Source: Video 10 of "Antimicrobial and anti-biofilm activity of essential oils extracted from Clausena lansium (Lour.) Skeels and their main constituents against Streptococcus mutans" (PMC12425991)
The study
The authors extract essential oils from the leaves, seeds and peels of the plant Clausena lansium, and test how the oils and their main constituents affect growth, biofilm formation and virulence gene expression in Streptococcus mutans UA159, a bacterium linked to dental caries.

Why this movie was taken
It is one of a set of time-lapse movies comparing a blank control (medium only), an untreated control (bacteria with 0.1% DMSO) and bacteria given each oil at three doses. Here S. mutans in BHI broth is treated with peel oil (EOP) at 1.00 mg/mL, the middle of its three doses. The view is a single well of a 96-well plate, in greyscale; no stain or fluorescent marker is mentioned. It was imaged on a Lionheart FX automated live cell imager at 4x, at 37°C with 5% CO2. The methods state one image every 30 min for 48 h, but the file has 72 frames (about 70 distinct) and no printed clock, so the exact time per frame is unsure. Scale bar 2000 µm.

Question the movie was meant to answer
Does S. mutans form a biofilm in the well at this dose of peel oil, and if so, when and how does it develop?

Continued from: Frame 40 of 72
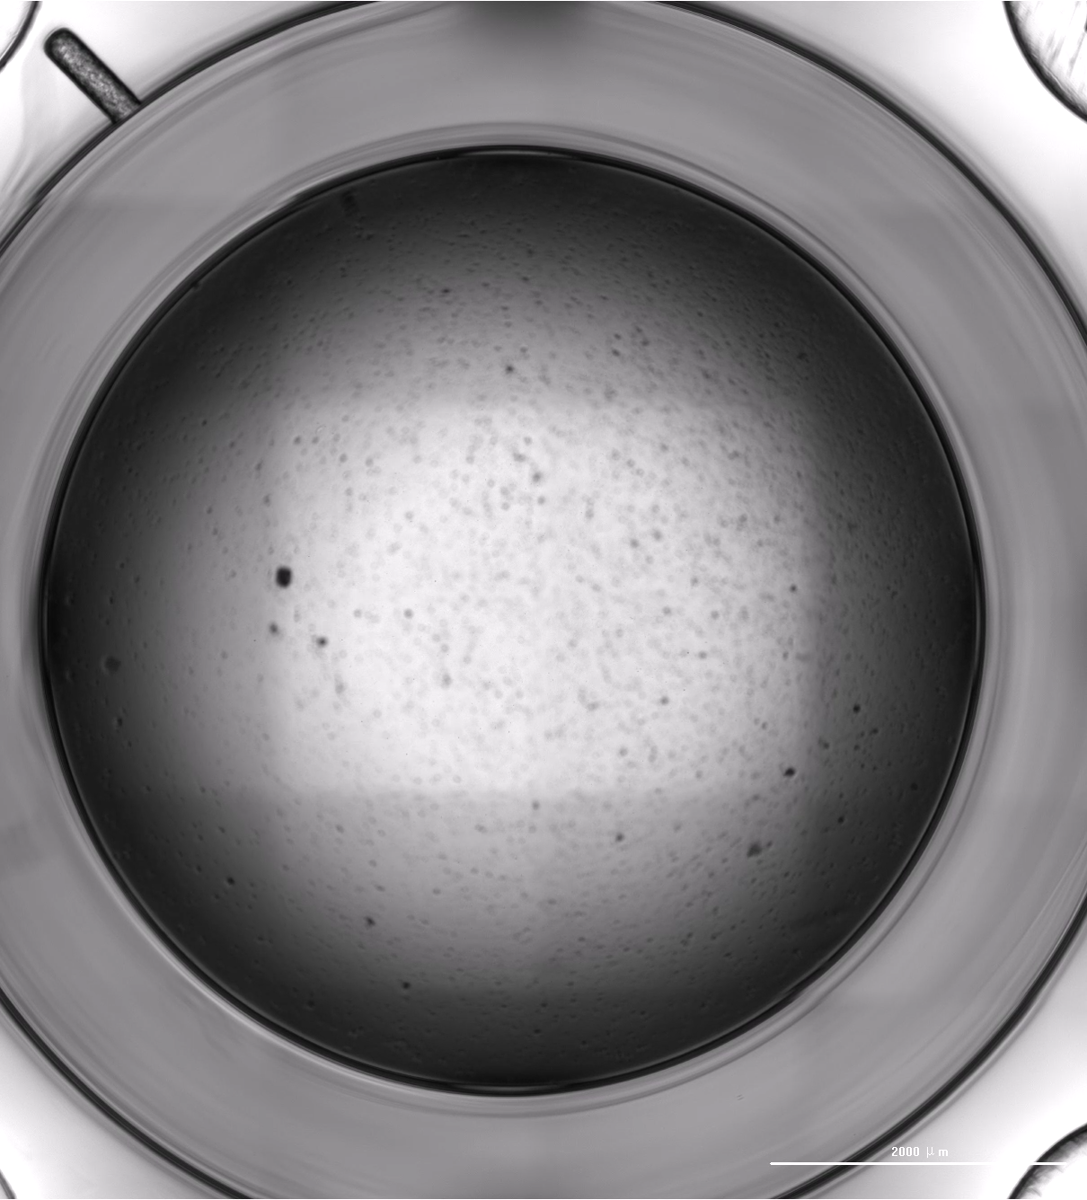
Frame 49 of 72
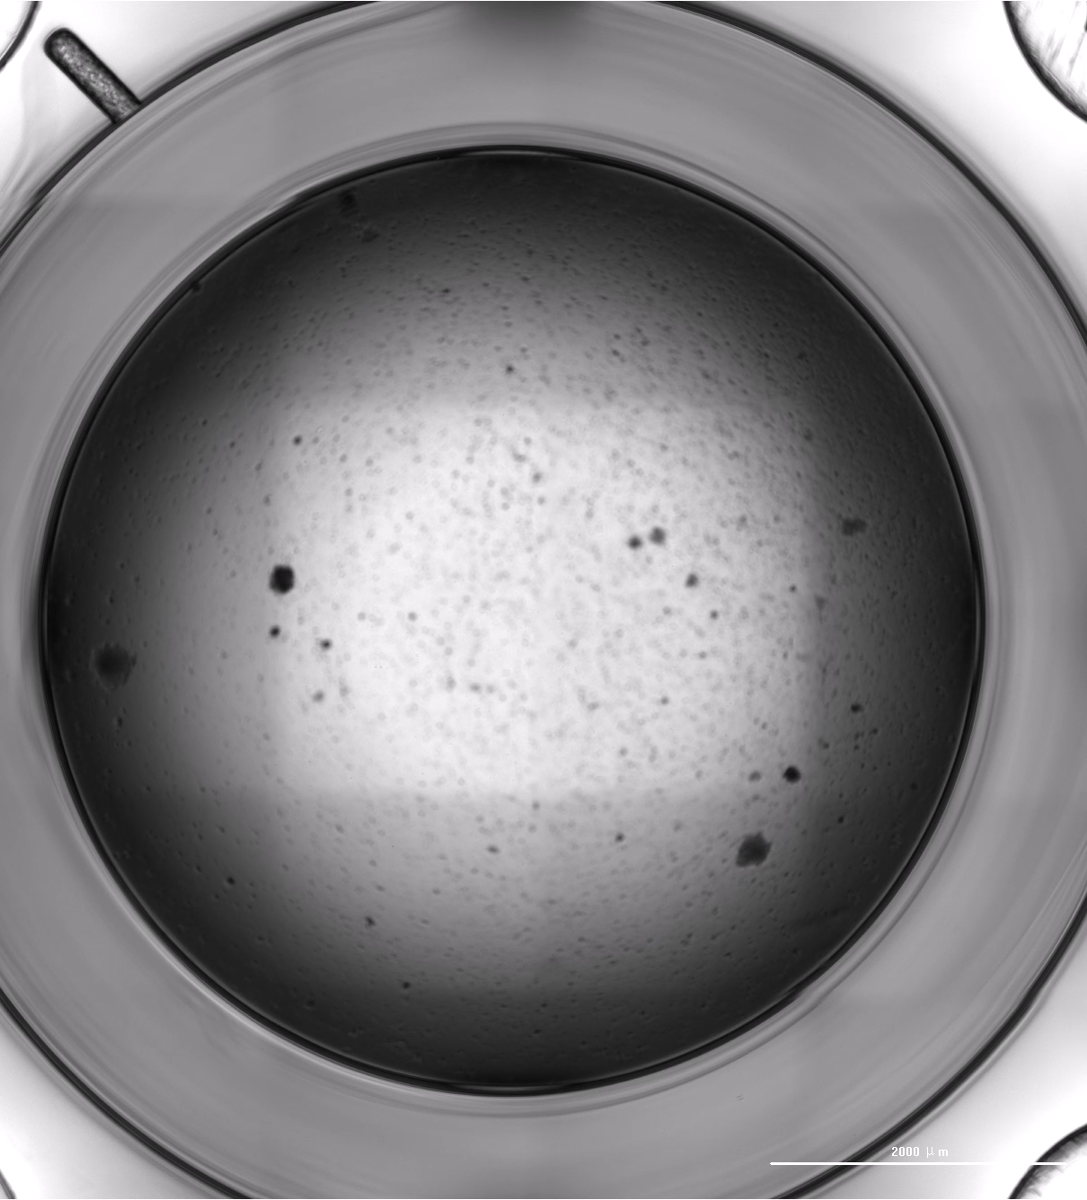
*S. mutans* is now probably growing as separate colonies founded by cells that survived or adapted to the peel oil, about 24 to 33 hours in. Both patches that emerged by frame 40 more than double in width in place, to over 200 µm. The darkest body widens by about 40%, and new clumps emerge at different times elsewhere, including two side by side near the centre. An early dark body that had barely changed for hours also starts to widen quickly. This staggered onset fits founders escaping lag or inhibition separately, perhaps as oil was lost or bound.

The clumps become lobed while most neighbouring specks stay unchanged. A contaminant remains possible; crystallising oil is unlikely, because the well with twice the oil stays free of such clumps. In compact clumps, doubling the width would need about three doublings in biomass, plausible over five to six hours; flatter clumps would need fewer. Daughter cells probably stay attached to one another, but no clumps have fused, so this is patchy, delayed growth rather than a continuous biofilm.

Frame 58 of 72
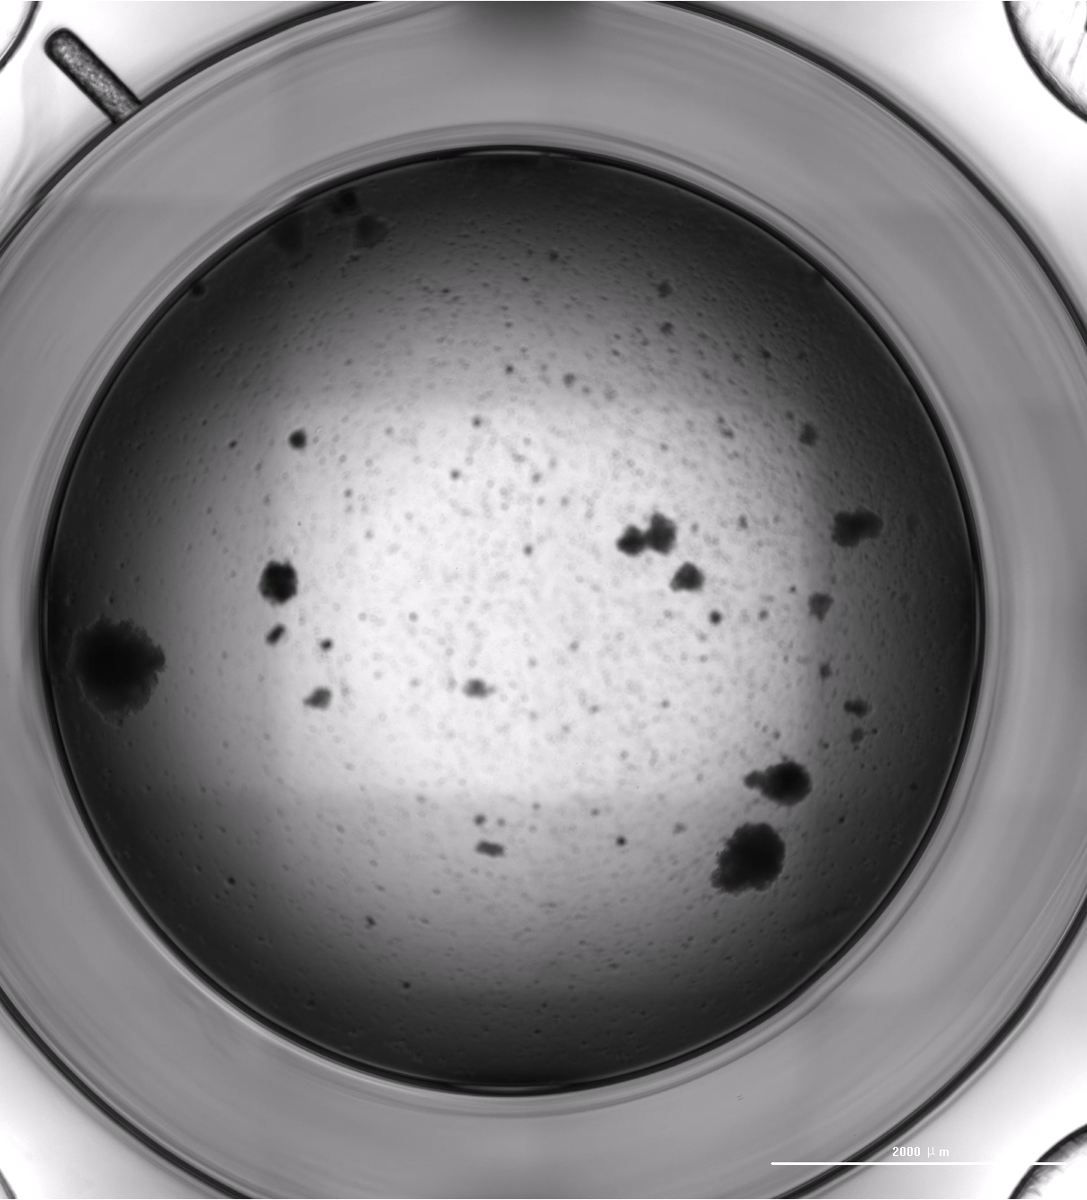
*S. mutans* is now probably expanding quickly from scattered founders, so at this dose the peel oil seems to have delayed or thinned growth without abolishing it, about 28 to 39 hours in. The two largest clumps roughly double in width, to about 600 and 500 µm, widening most noticeably late in the interval. That needs around two to three biomass doublings if the clumps are flat and just over three if compact, plausible in four to six hours for cells largely freed from inhibition.

Dense cores and ragged, lobed margins suggest daughters held in chains or matrix and pushed outward; the broth between clumps stays as clear as before, so few cells are released. Several smaller clumps also emerge. The darkest early body widens only about 40%, perhaps thickening or growing more slowly, whereas another early body near the largest clump roughly triples, absorbing a small neighbour. Early visibility therefore does not decide how fast a founder grows.

Neighbours now join, including the central pair, as growing margins meet, but wide gaps remain: this is patchy biofilm formation, not a continuous mat. Most fine specks remain unchanged. A contaminant cannot be excluded. The untreated well was opaque many hours earlier, which supports the oil as the cause of the delay.

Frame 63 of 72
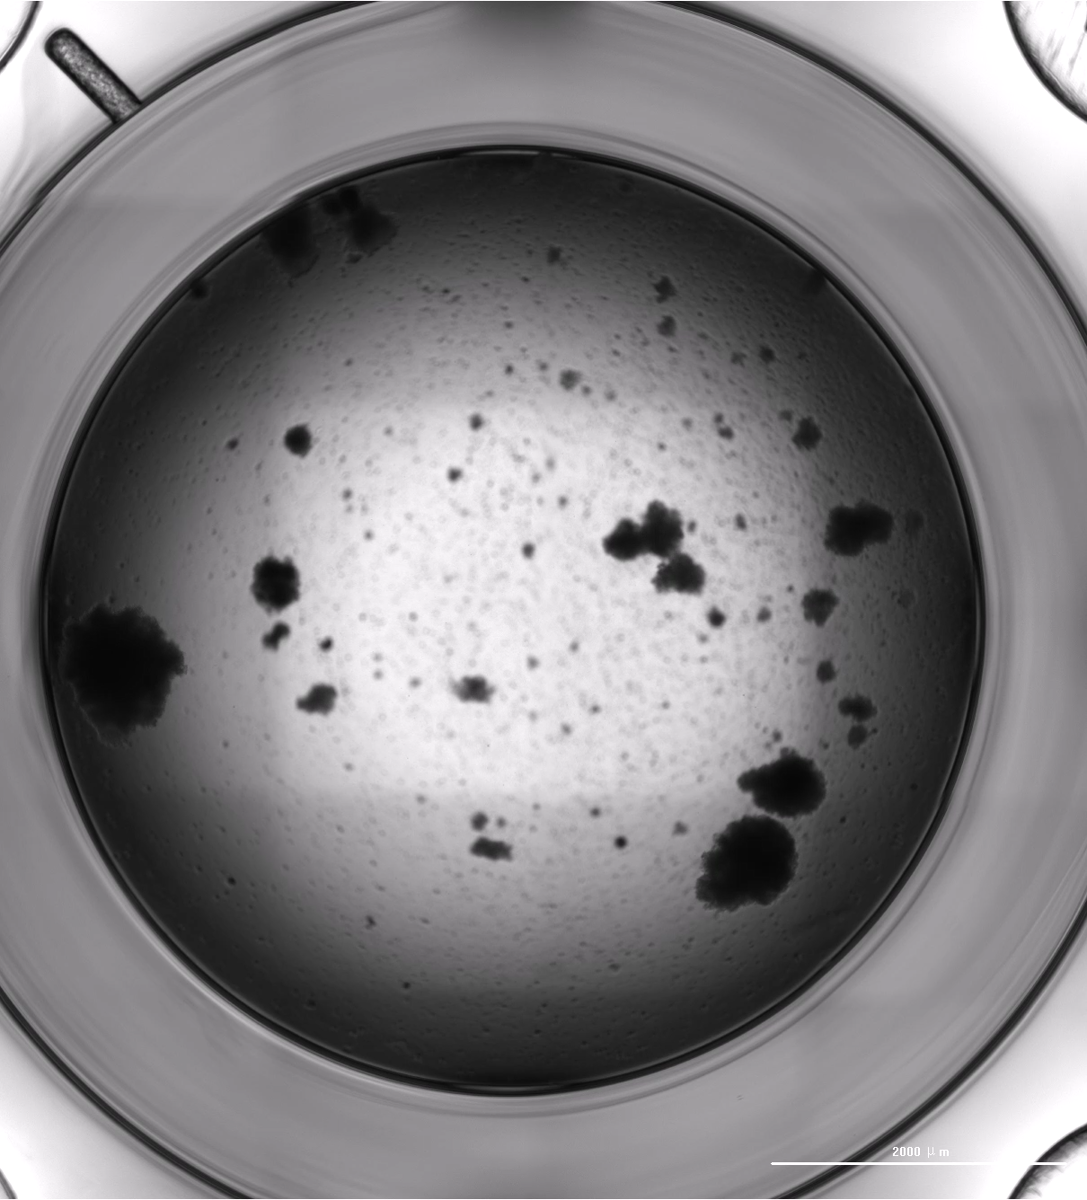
*S. mutans* is probably adding biomass across its established colonies, about 31 to 42 hours in, turning separate clumps into larger patches of biofilm. The two biggest widen by just over a third, to about 840 and 690 µm, without detaching or shedding obvious clouds of cells. That needs nearly one biomass doubling if they are flat or about 1.4 if compact, plausible in roughly 2.5 to 3.3 hours. The largest gains about 40 µm of width per frame, the same as before, so its margin advances at a constant pace even though its relative growth falls; growth mainly at the edge would do this. Lobed, opaque growth suggests that daughters stay bound in chains or matrix, though matrix is not visible.

The central pair meets its third neighbour late in the interval, apparently as their margins expand. Two large clumps near the wall nearly touch, while another group beside the wall grows inward. Many smaller bodies also darken and widen, so some small specks were slow or late founders. Clumps cover about 7% of the floor, twice as much as at frame 58, and wide gaps remain, so growth is still patchy. Whether the oil has weakened or the cells have adapted cannot be told.

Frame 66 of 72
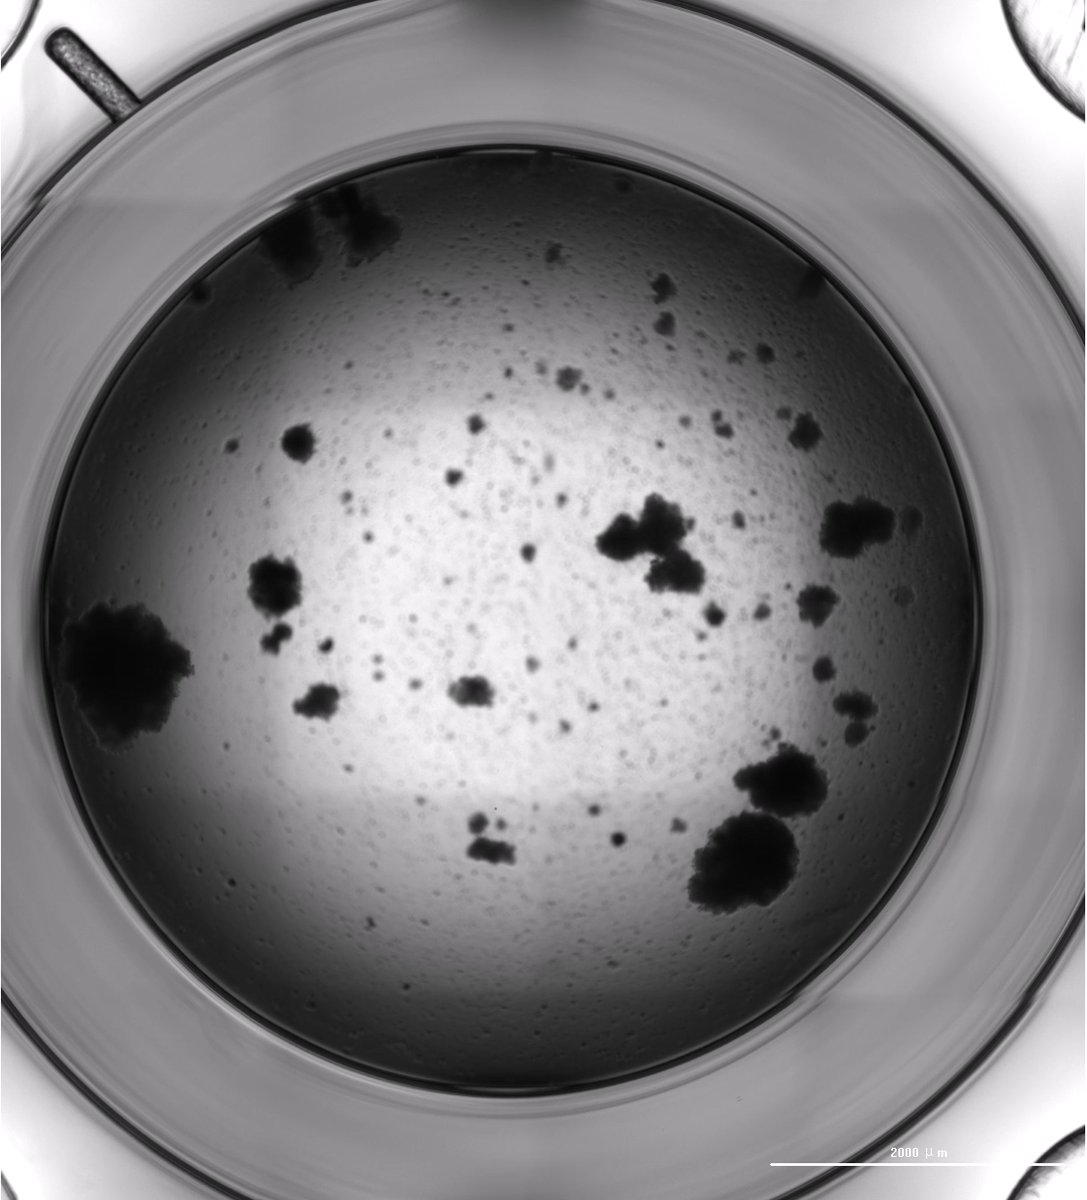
*S. mutans* is probably still adding biomass to its established colonies about 33 to 44 hours in, but their spread has slowed. Over 1.5 to 2 hours the two largest clumps widen by only about 6 to 8%, to roughly 890 and 740 µm, around 0.2 to 0.3 of a doubling and a slower rate per frame than in the previous interval. Growth limited to the colony edge, nutrient depletion or accumulating lactic acid could explain this, as could thickening that a view from below cannot show. The interval is short, so the slowdown is provisional.

The central trio stays joined and fills in slightly at its contacts, while the two large neighbours near the wall nearly close their gap. Smaller clumps enlarge only a little, without visible shedding, so their cells remain cohesive. Most fine specks do not change and wide gaps remain: the biofilm is consolidating around its founders rather than covering the floor.

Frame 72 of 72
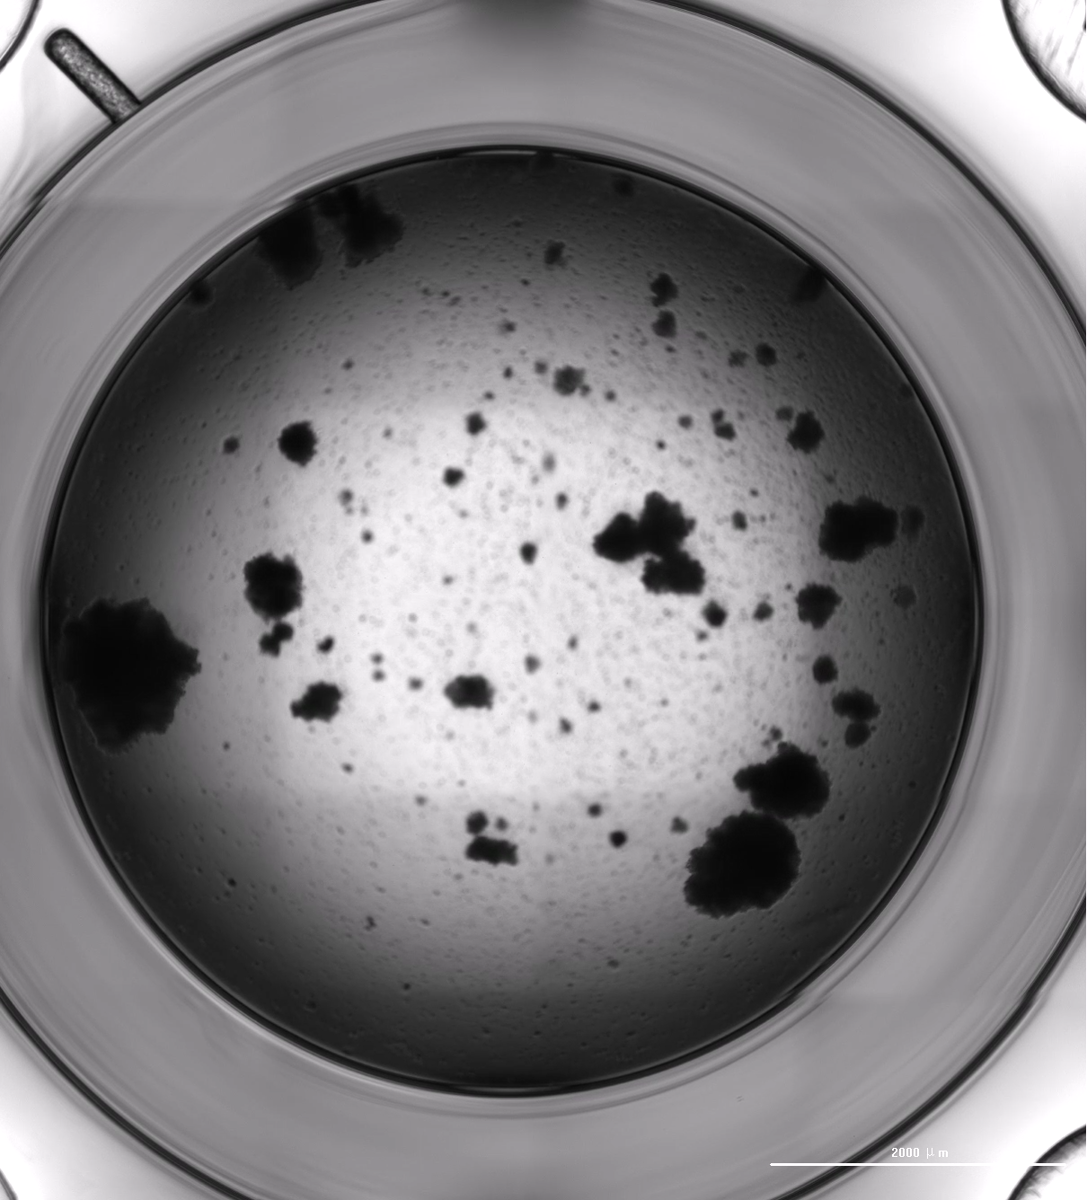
*S. mutans* is probably nearing the end of its growth, about 36 to 48 hours in: the colonies still expand, but more slowly. The two largest clumps gain only about 5 to 7% in width, to roughly 950 and 790 µm, over five distinct images (one frame is a repeat), against about 8% over three in the last interval. That is about 0.2 to 0.3 of a doubling in roughly 2.5 to 3.3 hours, so the slowdown now looks real. Sugar depletion and lactic acid buildup are likely causes, although hidden thickening remains possible.

The joined trio gains about 13% in area, as the largest clump does, the darkest early body reaches about 440 µm, and the two large neighbours near the wall have all but closed their gap. No clump breaks up, sheds cells or moves off, so the aggregates stay cohesive and the broth between them stays clear. Small clumps continue to cross into view, but no new large founders emerge and most fine specks remain static.

At this dose, then, the well ends with patchy, biofilm-like colonies over about a tenth of the floor rather than a continuous mat. A few slow founders were growing from the first hours, and most expansion came after about 20 to 27 hours. Beside an untreated well that was nearly opaque by about six to eight hours, this points to the oil as the cause, from one well per condition. Firm attachment was not tested by rinsing.

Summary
*Streptococcus mutans* in peel oil, at the dose listed as the minimum inhibitory concentration, probably lost or stalled most of its cells while a few founders built separate colonies. Times assume 30–40 min per frame. No mat or haze formed in the first 20 h. One compact body appeared by about frame 5, reached about 72 µm by frame 13 (6–8 h) and about 95 µm by frame 21 (10–14 h); a few others darkened alongside it. Many faint specks also accumulated, from about 320 to 825 by frame 31, mostly without enlarging. Two patches emerged by frame 40 (20–27 h), and about a dozen clumps were clear by frame 49 (24–33 h). They expanded fastest around frames 49–63, became lobed, and joined where growing margins met. By frame 72 (36–48 h) the two largest reached about 950 and 790 µm, clumps covered about 11% of the floor and growth had slowed, perhaps from sugar depletion or lactic acid.

Non-motile daughters held together by chains, adhesins or matrix would make such clumps. The oil may have killed or delayed most cells until survivors adapted or the oil was lost. Neither route is visible.

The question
Yes, probably: *S. mutans* forms biofilm-like growth at this dose, but late and in patches. Frames 1, 13 and 21 show no connected biofilm; frame 49 shows isolated enlarging clumps; frame 72 shows large, partly joined aggregates with wide gaps between them. It develops mainly by outward growth of fixed clumps and contact between neighbours, with smaller clumps still appearing after frame 49.

The companion wells place this in a dose series. The untreated well clouded by frames 5–7 and was nearly opaque by frame 13. With 0.50 mg/mL peel oil, colonies covered most of the floor by about frame 31. With 2.00 mg/mL no growth was visible to the end, as in blank broth. The delay and thinning therefore most likely come from the oil, with one well per condition. Timing is approximate, 4x imaging misses thin layers, and species identity, firm attachment and matrix were not tested.

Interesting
1. Early visibility did not predict final size. The dark body visible by frame 13 ended near 440 µm, while two patches that emerged by about frame 40 reached 790–950 µm. Another early body stayed near 80 µm until about frame 40, then expanded to over 500 µm with its joined neighbours. Founders may differ in tolerance, in thickness or in when they escape lag; contaminants are also possible. The size differences are clear, their cause uncertain. Confocal height measurements, 16S sequencing and oil-tolerance tests on picked colonies would separate these.

2. Growth is confined to aggregates, with clear broth between them to the end. The plate's brightness stayed constant and the untreated well showed strong clouding, so exposure is unlikely to hide turbidity. Oil stress may favour chaining or cohesion, or few cells may have survived. Confidence in the clear broth is good, in its cause low. Plate counts of the broth and live/dead plus glucan staining would test this.

3. The many faint specks are unexplained. Blank broth and the 2.00 mg/mL well have almost none, which argues against simple condensation or oil droplets, while the untreated well gains similar specks just before it clouds. Yet most here never enlarge. They may be stalled clumps of injured cells, at uncertain depth. Confidence is low. Higher magnification with a focus series and live/dead staining at about 10 h would tell.

